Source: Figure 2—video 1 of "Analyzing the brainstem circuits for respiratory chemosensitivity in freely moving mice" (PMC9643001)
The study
The authors use a head-mounted mini-microscope and an implanted GRIN lens to image calcium in brainstem nuclei linked to breathing, in awake, freely moving adult mice breathing CO2-enriched air.

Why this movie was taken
It is an example recording from the retrotrapezoid nucleus (RTN) of a male C57BL/6 mouse. Neurons express GCaMP6s from the synapsin promoter (brighter when calcium rises). The mouse sits in a plethysmography chamber; the protocol is 0% inspired CO2, then about 3 min each of 3% and 6%, then 0%. Software screen with four panels: top right, motion-corrected fluorescence (greyscale, full field 733 x 574 µm) with two red circles marking hand-drawn regions; top left, their fluorescence traces (C00, C01; which circle is which is not stated); bottom left, breathing frequency (f), CO2 (%) and raw breathing trace; bottom right, video of the mouse, labelled "Hypercapnia with hyperoxia" (the paper's methods give 21% O2). Trace axes run to nearly 600, presumably seconds; there is no running clock.

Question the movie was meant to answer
Does calcium in individual RTN neurons change with inspired CO2 and breathing, and if so with what time course?

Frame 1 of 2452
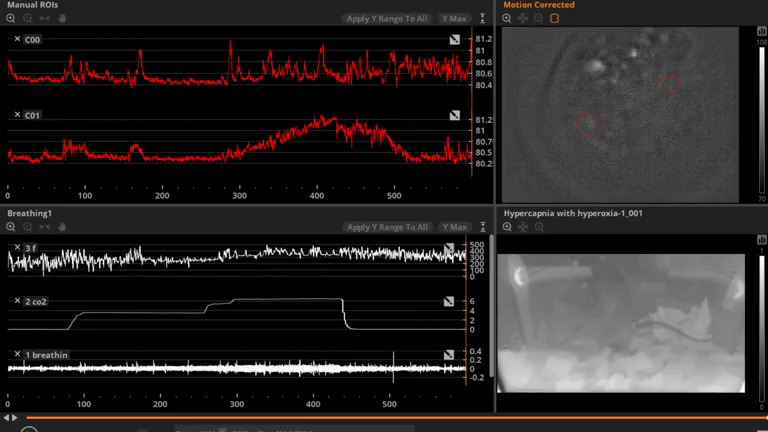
The retrotrapezoid nucleus lies near the ventral surface of the medulla and helps match breathing to blood CO2. In other work, its Phox2b-expressing glutamatergic neurons sense CO2-driven acidification through GPR4 and TASK-2 [PMC11376338], receive carotid body input [PMC4429526], and excite the respiratory rhythm and pattern circuits. Synapsin drives GCaMP6s in neurons generally, so the imaged cells need not all be chemoreceptors. The experiment steps inspired CO2 to ask which cells raise calcium, and how fast.

The full traces are already drawn and the cursor sits at their end, so the animal is probably back in CO2-free air. The C01 neuron is near baseline, after a slow calcium rise that began around 285 s, as CO2 climbed to 6%, and peaked near 400-425 s. Its calcium outlasted CO2 withdrawal (about 438 s), settling only near 515 s; its trace shows only low bumps earlier. The C00 neuron instead fires brief calcium transients, before, during and after CO2, and still fluctuates now. Breathing grew faster and deeper at 6%, and its frequency remains raised. The circled cells are barely above background, whereas several uncircled cells are bright. Graded CO2 drive probably explains C01; arousal or movement could explain C00.

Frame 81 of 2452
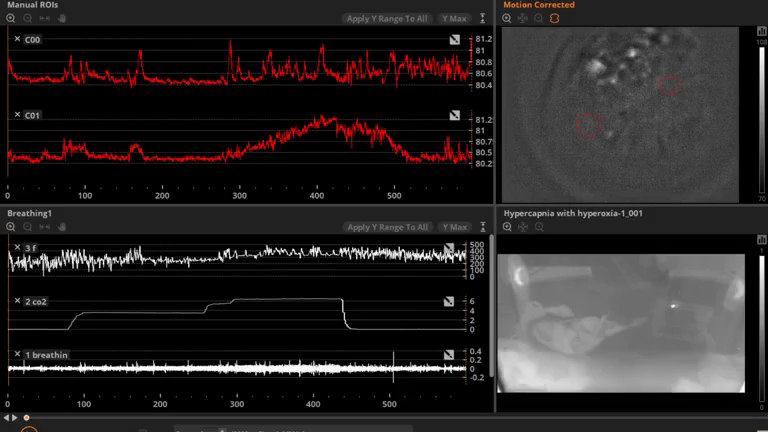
The system is now in its CO2-free baseline: the playback cursor has jumped from the end of the recording to its start, about 80 s before CO2 begins to rise. The differences between the two frames therefore compare late recovery with baseline and are not a response unfolding between them.

At this baseline the C01 neuron has low calcium, as expected of a cell awaiting stronger chemical drive. C00 starts elevated and falls over the first seconds, perhaps the tail of a spontaneous transient, though illumination onset could contribute. The uncircled cluster stands out more strongly than in late recovery, so its brightness does not need added CO2. That difference need not be calcium: ten minutes of illumination can bleach the indicator, and the focus may have drifted. The cells could be tonically active, or driven by arousal or movement, and synapsin labelling leaves their type open.

The breathing trace is irregular through this baseline, with fast bursts that probably reflect sniffing or exploration. Behaviour must therefore be separated from chemosensory drive before crediting CO2.

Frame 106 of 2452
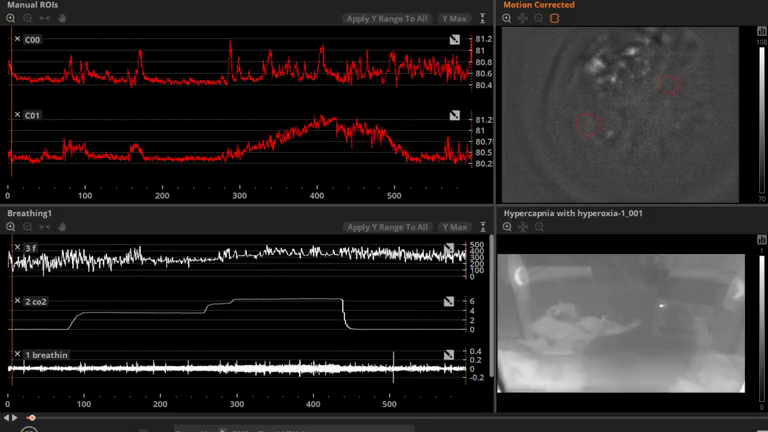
The mouse is moving while still breathing CO2-free air, so anything its neurons do here is baseline activity. The cursor has advanced only about 5 s, and the animal's outline in the chamber changes repeatedly as it shifts posture; the low contrast does not let me name the behaviour. Its breathing frequency is irregular over the same stretch, which fits an awake, active animal whose cortical and limbic inputs override a steady chemical rhythm.

Most of the uncircled bright cells stay bright through the movement, while the brightest one fluctuates, now dimmer than before. GCaMP6s can follow changes on this timescale, but slight focus shifts could do the same.

C01 also starts slightly raised and falls with C00. A shared decline weakens my suggestion of a spontaneous C00 transient and makes a common cause likelier, such as illumination settling, out-of-focus neuropil or waning arousal. Neither cell shows a clear burst tied to the posture change.

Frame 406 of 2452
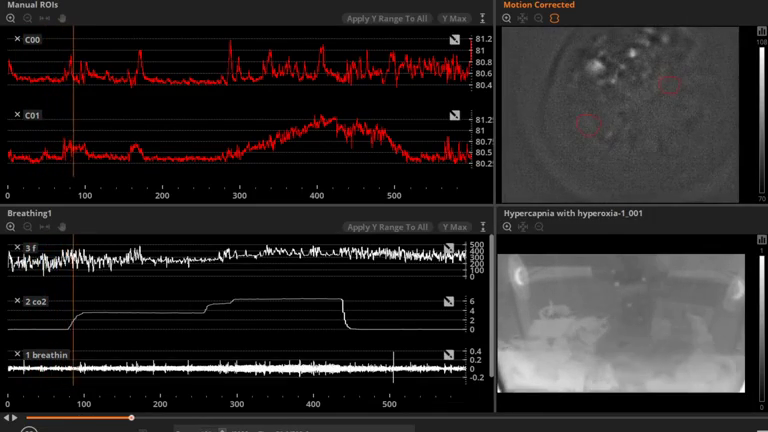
The mouse becomes active just before the first CO2 step arrives, so the RTN's first calcium change here cannot be a response to CO2. For most of the first minute the animal stays in one place; a small posture change near 45-50 s comes with a slight C01 bump, while C00 makes only small fluctuations. At about 71 s it shifts, and by 85 s it has turned and disturbed its nest material. Breathing frequency swings widely, and CO2 starts rising only near 78 s, on its way to about 3%.

C01's trace steps up with the first shift at 71-73 s, some six seconds before any CO2 rise, which rules out the gas as its trigger. C00 starts to rise at about the same time and peaks sharply near 82 s, while the mouse is moving. Arousal or movement is therefore the likelier drive for both.

The uncircled cluster also becomes about 20% more contrasted and shifts by a few micrometres over these seconds, and no distinct cell lights up inside the right-hand circle. A shared change of this kind could be diffuse neuropil activity, but a movement-related focus change explains it at least as well. C01's small elevation is therefore weak evidence for firing in one neuron.

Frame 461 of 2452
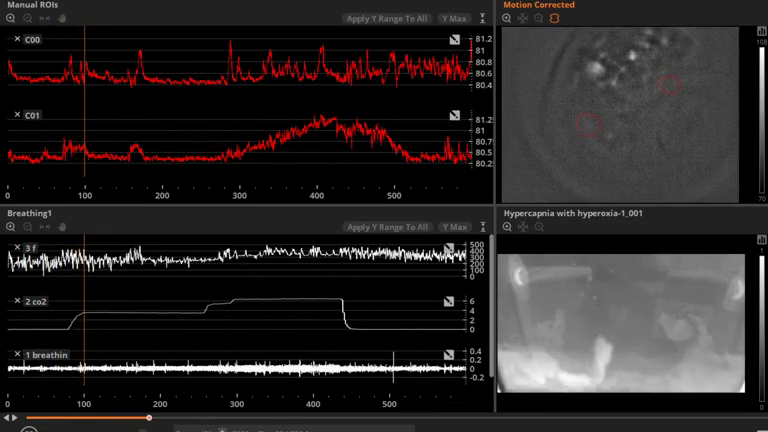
The RTN is now reaching the plateau of the first CO2 step, about 3.5% by 100 s, but these 15 s do not isolate a chemical response because the mouse is still active. It moves repeatedly, most strongly in the last few seconds, when it changes position sharply and displaces nest material. Its breathing frequency still swings widely.

C01's trace holds its small elevation through this stretch. C00 produces a brief transient near 95 s and is beginning another at 100 s; both accompany movement, which supports arousal or movement as its drive, though two coincidences cannot prove it. Faster or deeper breathing can limit the rise in arterial CO2 during mild hypercapnia, so C01 may be getting little acid drive here. Blood gases are not measured.

The uncircled cells stay brighter and sharper than before the activity began, and for several seconds near 88-92 s the whole cluster sits about 10 µm out of place. C01's elevation lasts as long as this altered view of the tissue, so focus or neuropil remains as good an explanation as firing in that cell.

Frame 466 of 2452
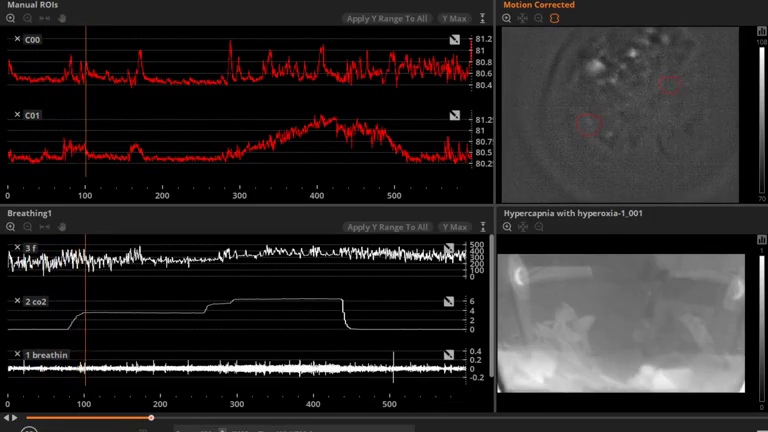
The mouse makes a fast, large movement in just over a second, too fast for the RTN's slow chemical drive to be the obvious cause. It moves abruptly and its nest material is thrown into a new arrangement, while inspired CO2 holds at about 3.5%. The rapid swings in breathing frequency here probably mix sniffing and exertion with pressure disturbances from the body itself, so they are a poor measure of chemoreflex drive.

C00 is rising into another brief transient, so its calcium coincides with vigorous movement again. C01's small elevation starts to fall in this same second. As it does, the uncircled cluster slips back to its resting position and loses the extra contrast it had held during the activity. This shared timing suggests that C01's elevation came largely from a changed view of the tissue or from diffuse neuropil, and makes it poor evidence for either acid sensing or arousal in that neuron.

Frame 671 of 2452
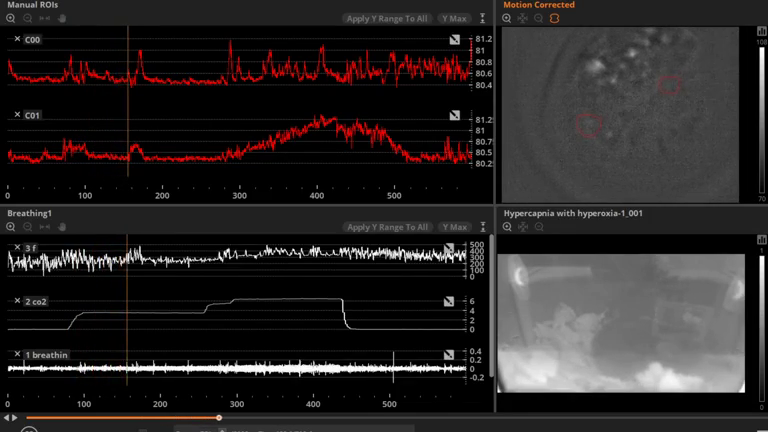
The RTN now gives the cleanest test so far of the 3% step, and neither circled neuron sustains a response. Inspired CO2 holds at about 3.5% throughout, yet C01 drops within seconds and stays near baseline. C00 peaks near 103 s, declines over the next 20 s, makes one small rise near 129 s with a brief movement and a burst of faster breathing, and then falls quiet. A purely acid-driven cell should keep its calcium up while acidity stays raised, so this dose is probably below C01's effective threshold, or increased ventilation is limiting the rise in arterial CO2.

Breathing frequency keeps swinging until about 135 s, then steadies near 250 per minute as the mouse settles. C01 is already quiet during those swings, so irregular breathing alone does not raise its signal. The uncircled cells remain bright and hold their position, without a shared rise, which makes the quiet C01 trace here more trustworthy than its earlier elevation.

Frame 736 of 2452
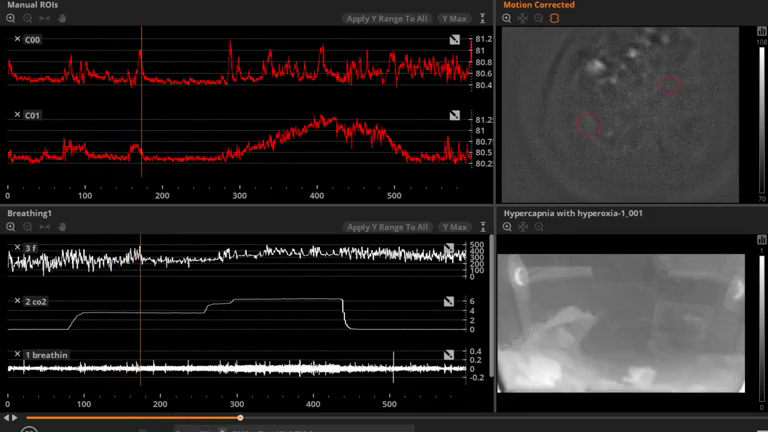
The mouse enters a bout of strong activity while inspired CO2 stays near 3.5%, so a change in CO2 supply cannot explain the new signals. It leaves its settled posture, moves about the chamber and repeatedly rearranges its nest material, and breathing frequency becomes fast and unsteady.

C00 stays low for about 10 s and then produces a large transient near 170-172 s, already falling where the cursor now sits. A distinct patch brightens in the left-hand circle at that moment, with the tissue back in register, so this looks like real calcium in that cell. It is linked to particular actions or to a burst of arousal.

C01's trace rises earlier, near 158 s, and holds a low hump, but no distinct cell appears in the right-hand circle. Through most of the hump the uncircled cluster sits about 10 µm out of place, at one point over 20 µm, and looks sharper than before. C01's hump is therefore more likely displaced tissue, changed focus or diffuse neuropil than a burst in that neuron. This repeats its earlier elevation, which also came with activity and a shifted field.

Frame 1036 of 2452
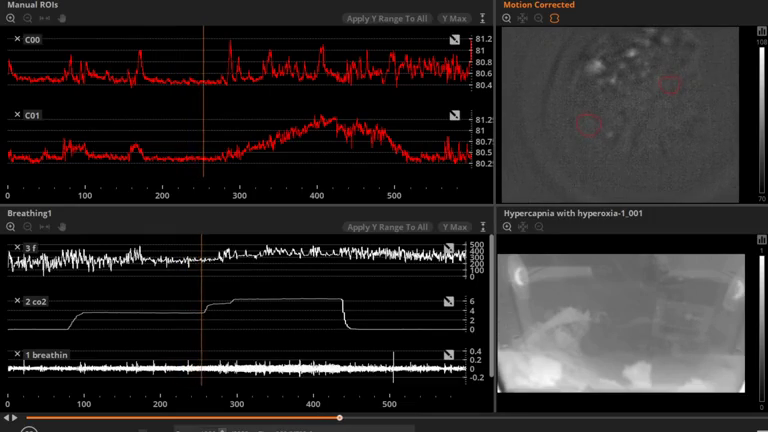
The RTN gives its longest undisturbed look at the 3% step, and both circled neurons stay quiet throughout. Inspired CO2 is steady near 3.5% from about 175 to 250 s. C00 and C01 fall within seconds of the activity bout, then hold flat, with C01 at or slightly below its CO2-free level. Breathing steadies near 250 per minute with brief dips, and the mouse mostly shows small posture changes, consistent with quiet rest; sleep cannot be judged without EEG.

This dose therefore does not sustain C01 calcium even after nearly three minutes, so slow acid build-up alone cannot explain the earlier humps. Ventilation may be limiting the rise in arterial CO2, or small changes in firing may escape GCaMP6s. The tissue holds still here, so the flat traces are not hidden by motion.

Several uncircled cells remain bright through the quiet period, so their signal does not require vigorous movement. The cluster as a whole fades by roughly a tenth with the field in register, which could be waning activity at rest or slow bleaching.

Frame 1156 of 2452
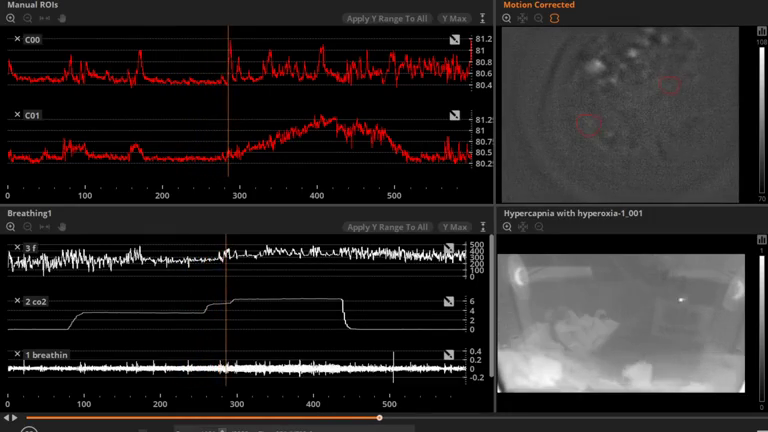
The RTN passes through the first stage of the second CO2 step, and chemical drive and arousal begin to overlap only at its end. Inspired CO2 climbs from about 3.5% to just over 5% within some 10 s, then holds. For roughly the first 20 s the mouse is almost motionless and both circled neurons are flat, while breathing frequency creeps up from about 255 to 275 per minute and becomes very regular. The reflex may therefore already be working before either neuron changes. Such a delay in the neurons fits the time needed for CO2 to build up in brain tissue, though a higher activation threshold would look similar.

At about 276 s the mouse shifts posture and breathing jumps above 320 per minute; both traces make a small bump and return within a few seconds. In the last 2-3 s it moves abruptly, rearranging the nest material. Rising CO2 may have roused it; in other work, hypercapnia wakes mice through parabrachial neurons tuned by serotonergic input [PMC7265411].

C01 is just lifting off baseline. C00 is shooting up as the movement begins, again fitting a behavioural input. The uncircled cells show no shared rise.

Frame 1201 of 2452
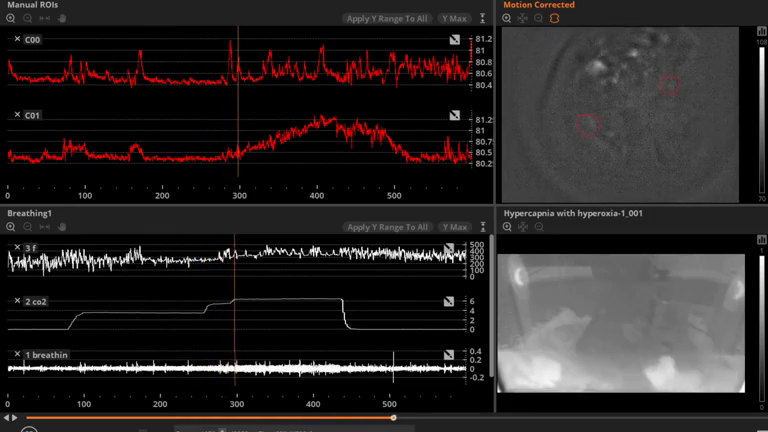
Inspired CO2 now completes its climb from just over 5% to about 6%, and the two circled neurons begin to separate. C00's calcium follows the animal's actions: its sharp transient peaks near 288 s, and the left-hand cell brightens, as the mouse makes a large movement that rearranges the nest material. It falls back while the mouse is largely still for several seconds, and a smaller transient begins with renewed movement near 297 s, although CO2 was rising or high throughout. The tissue stays in register during the large peak, so motion is a weak explanation for it.

C01 makes no matching spike. Its trace lifts slightly off baseline, and a faint cell starts to appear in the right-hand circle, the first sign there of a discrete soma. It appears some 30 s after CO2 began its second rise, as expected if brain tissue acidifies gradually or synaptic drive builds slowly.

Breathing frequency stays near 300 per minute during the still period, above its earlier resting level, so the faster breathing is not merely exertion; CO2 drive or lingering arousal could sustain it. The uncircled cells show no shared rise.

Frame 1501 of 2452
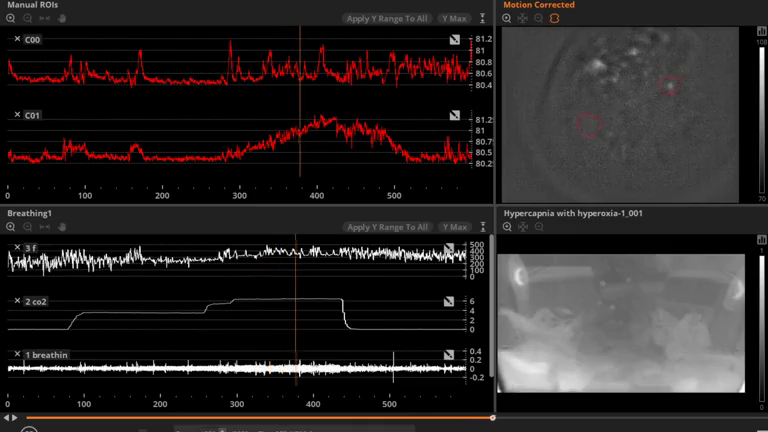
The RTN now shows its clearest candidate chemosensory response: C01's calcium climbs for about 80 s while inspired CO2 stays near 6%. The cell in the right-hand circle, faint at first, becomes distinct within about 20 s and brightens steadily in step with C01's trace, so right is C01; the left-hand cell brightens with C00's transients.

C01 climbs while the mouse is mostly settled, until about 328 s, and continues when it becomes active and rearranges its nest. This favours sustained CO2 drive over movement. C00 stays fairly low during the calm, then produces repeated transients, the largest near 340 s, around the renewed activity, as a behavioural input would predict.

Breathing frequency is already raised during the calm, near 335 per minute against about 255 at rest, and breaths are already larger; frequency steps up again near 330-340 s with the activity. The ventilatory response was therefore under way by the time C01 started to climb, so this neuron cannot have started it, though it could help sustain it. Gradual tissue acidification or accumulating network input could set C01's slow pace. The uncircled cluster shows no matching ramp, and even loses contrast while C01 first rises, arguing against a field-wide focus or illumination change.

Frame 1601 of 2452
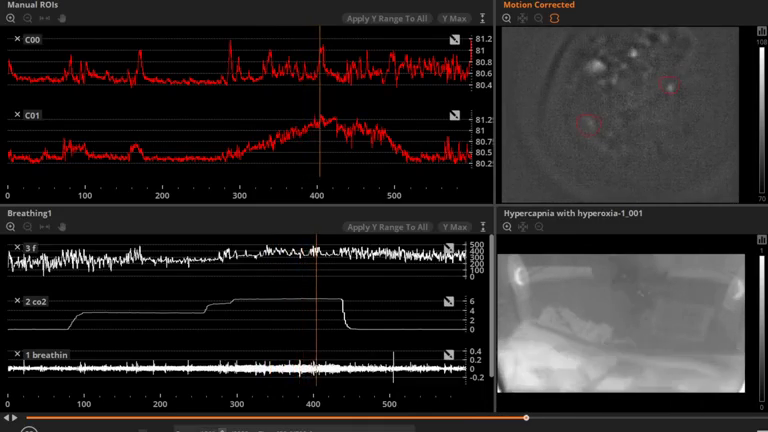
C01 approaches its maximum while inspired CO2 stays just above 6%, so its calcium is nearing a plateau about two minutes into this dose. It keeps climbing through a movement bout near 382-386 s and through the calm that follows until about 395 s, so the climb does not depend on what the mouse is doing, again favouring sustained chemical drive. Levelling off could mean that brain acidity is approaching a steady state as deeper, faster breathing clears CO2, or that firing adapts; saturation of GCaMP6s is less likely but not excluded.

C00 makes a small transient with the first bout. In the last several seconds the mouse makes large movements and rearranges its nest, and C00 fires a larger one, near its peak at 404 s. The left-hand cell, dim until then, brightens at that moment, while the right-hand cell was already bright. This fits left as C00 and right as C01.

C00 is therefore again linked to action at unchanged CO2, perhaps through motor or arousal inputs. The field shifts by about 10 µm near 402 s and some uncircled cells look brighter and sharper, so movement of the tissue may add to the change.

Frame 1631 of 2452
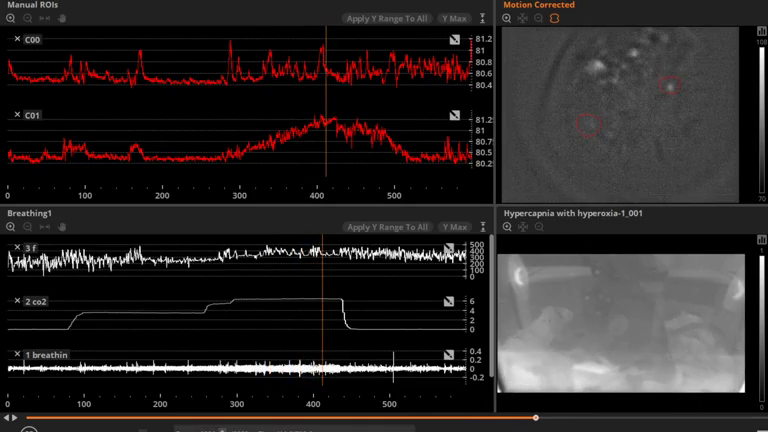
C00's burst ends as the mouse settles, while C01 stays near its maximum at an unchanged 6% CO2, so the two neurons separate clearly within about 8 s. The mouse first makes another large movement that rearranges its nest, then largely holds its place for the last few seconds. C00 peaks during this activity and falls back; the left-hand cell brightens briefly and then fades to near background. A fall over a few seconds is compatible with GCaMP6s clearing after a burst of firing stops, and points to a short-lived motor or arousal input.

The right-hand cell stays bright through both movement and calm, matching C01's plateau and strengthening the assignment of left to C00 and right to C01. Sustained acid or network drive remains the better explanation for C01, since it does not fall when movement ends. The right-hand cell shifts slightly inside its circle during the movement, so residual tissue motion could still distort C00's peak.

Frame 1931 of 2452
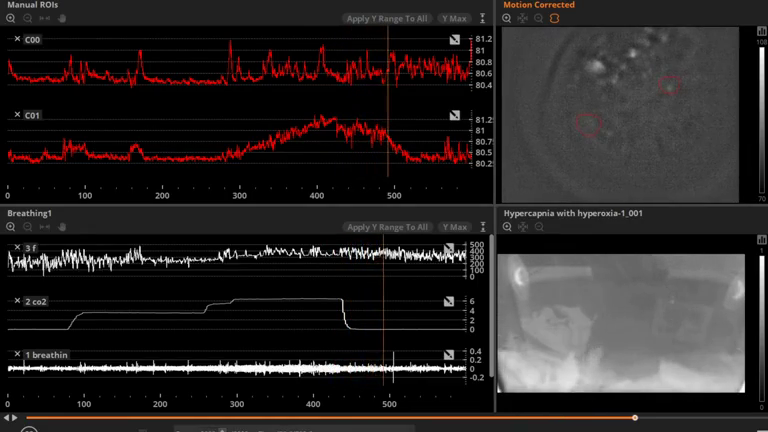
C01 keeps most of its raised calcium for about 40 s after inspired CO2 is withdrawn, so it does not simply follow the inhaled gas. CO2 falls from just above 6% to near zero between about 438 and 450 s. C01's trace steps down near 425 s, exactly when the whole field jumps by about 10 µm and the uncircled cells dim together, so much of that step is optical. It dips again at 436-445 s with vigorous movement and a still larger displacement. It then returns to nearly 90% of its peak near 450-456 s, in CO2-free air, drifts lower, and falls clearly from about 488 s. The right-hand cell is now dimmer, while most of the uncircled cluster stays bright.

This lag is far longer than GCaMP6s decay, so slow CO2 washout from brain tissue or persistent network drive is likelier. The breathing trace narrows abruptly near 435 s, some 2 s before the measured CO2 starts to fall and as the mouse starts moving. That timing suits a change in behaviour or in chamber gas flow better than a chemoreflex. Breathing frequency stays high and unsteady.

The mouse repeatedly rearranges its nest, and C00 keeps firing transients without CO2. Ongoing arousal could therefore also prolong C01's response.

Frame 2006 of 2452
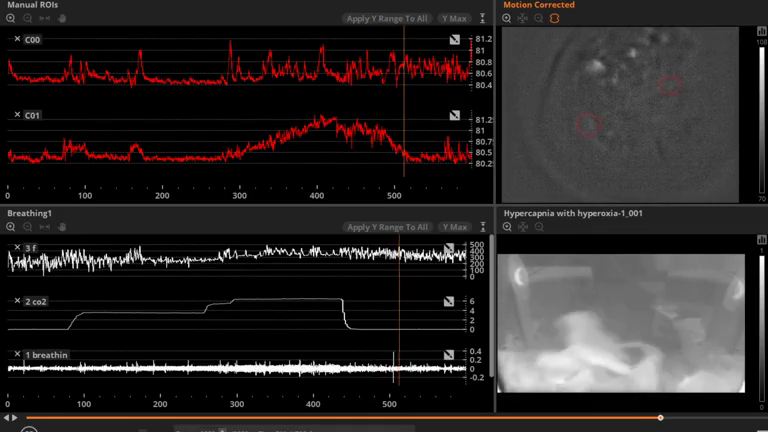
C01's response to 6% CO2 is ending: its calcium falls over about 20 s to within roughly a fifth of its peak height above baseline, more than a minute after CO2 withdrawal, and the right-hand cell fades almost into background. It passes half of its peak near 494 s, about 55 s after the gas was removed. The slow fall is consistent with acid drive dissipating as CO2 clears from brain tissue, although withdrawal of network input could look similar; tissue pH was not measured.

The mouse stays vigorously active, changing position and rearranging its nest, yet C01 keeps falling. This weakens my suggestion that arousal was prolonging its response. C00 instead produces another transient near 495-498 s, dips near 503 s and rises again, and the left-hand cell brightens with it. The opposite behaviour supports separate inputs. The field jumps and blurs near 498-502 s, so part of C00's dip may be optical.

Breathing frequency remains raised as C01 falls, so exertion or arousal probably sustains it now. The isolated breathing spike near 505 s is probably a pressure disturbance. Apart from that brief blur the uncircled cluster stays bright, arguing against field-wide dimming.

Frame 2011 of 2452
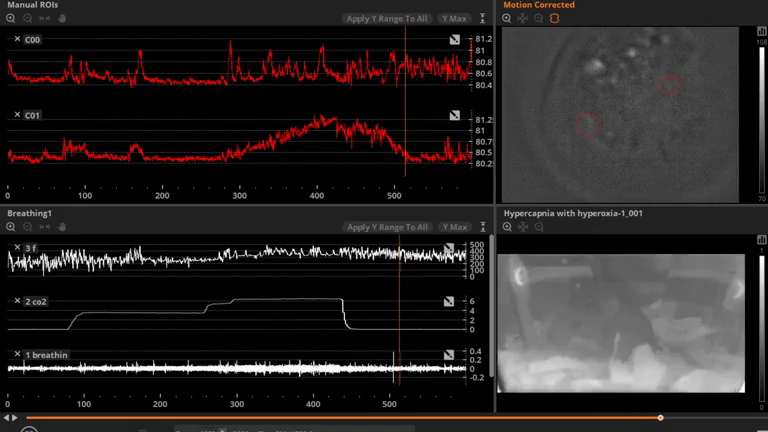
The mouse makes another abrupt movement in CO2-free air, the most abrupt of the recording, and C01 does not respond. Within about a second a mass of pale nest material that the mouse had heaved up drops away and the bedding is rearranged; the animal itself is the dark form behind it. C01's calcium, in the last part of its decline, does not turn upward, and the right-hand cell is barely above background. A strong burst of firing would be expected to start lifting GCaMP6s even within this second, so a single vigorous action does not obviously drive this neuron as its CO2-related input fades. Weak or delayed firing could still go undetected over so short a time.

C00 rises a little at an already raised level, without a distinct peak that I can tie to this movement. Its input may therefore track a sustained active or aroused state as well as individual actions. The uncircled cells show no shared surge, and breathing frequency stays raised and unsteady without CO2, consistent with ongoing activity.

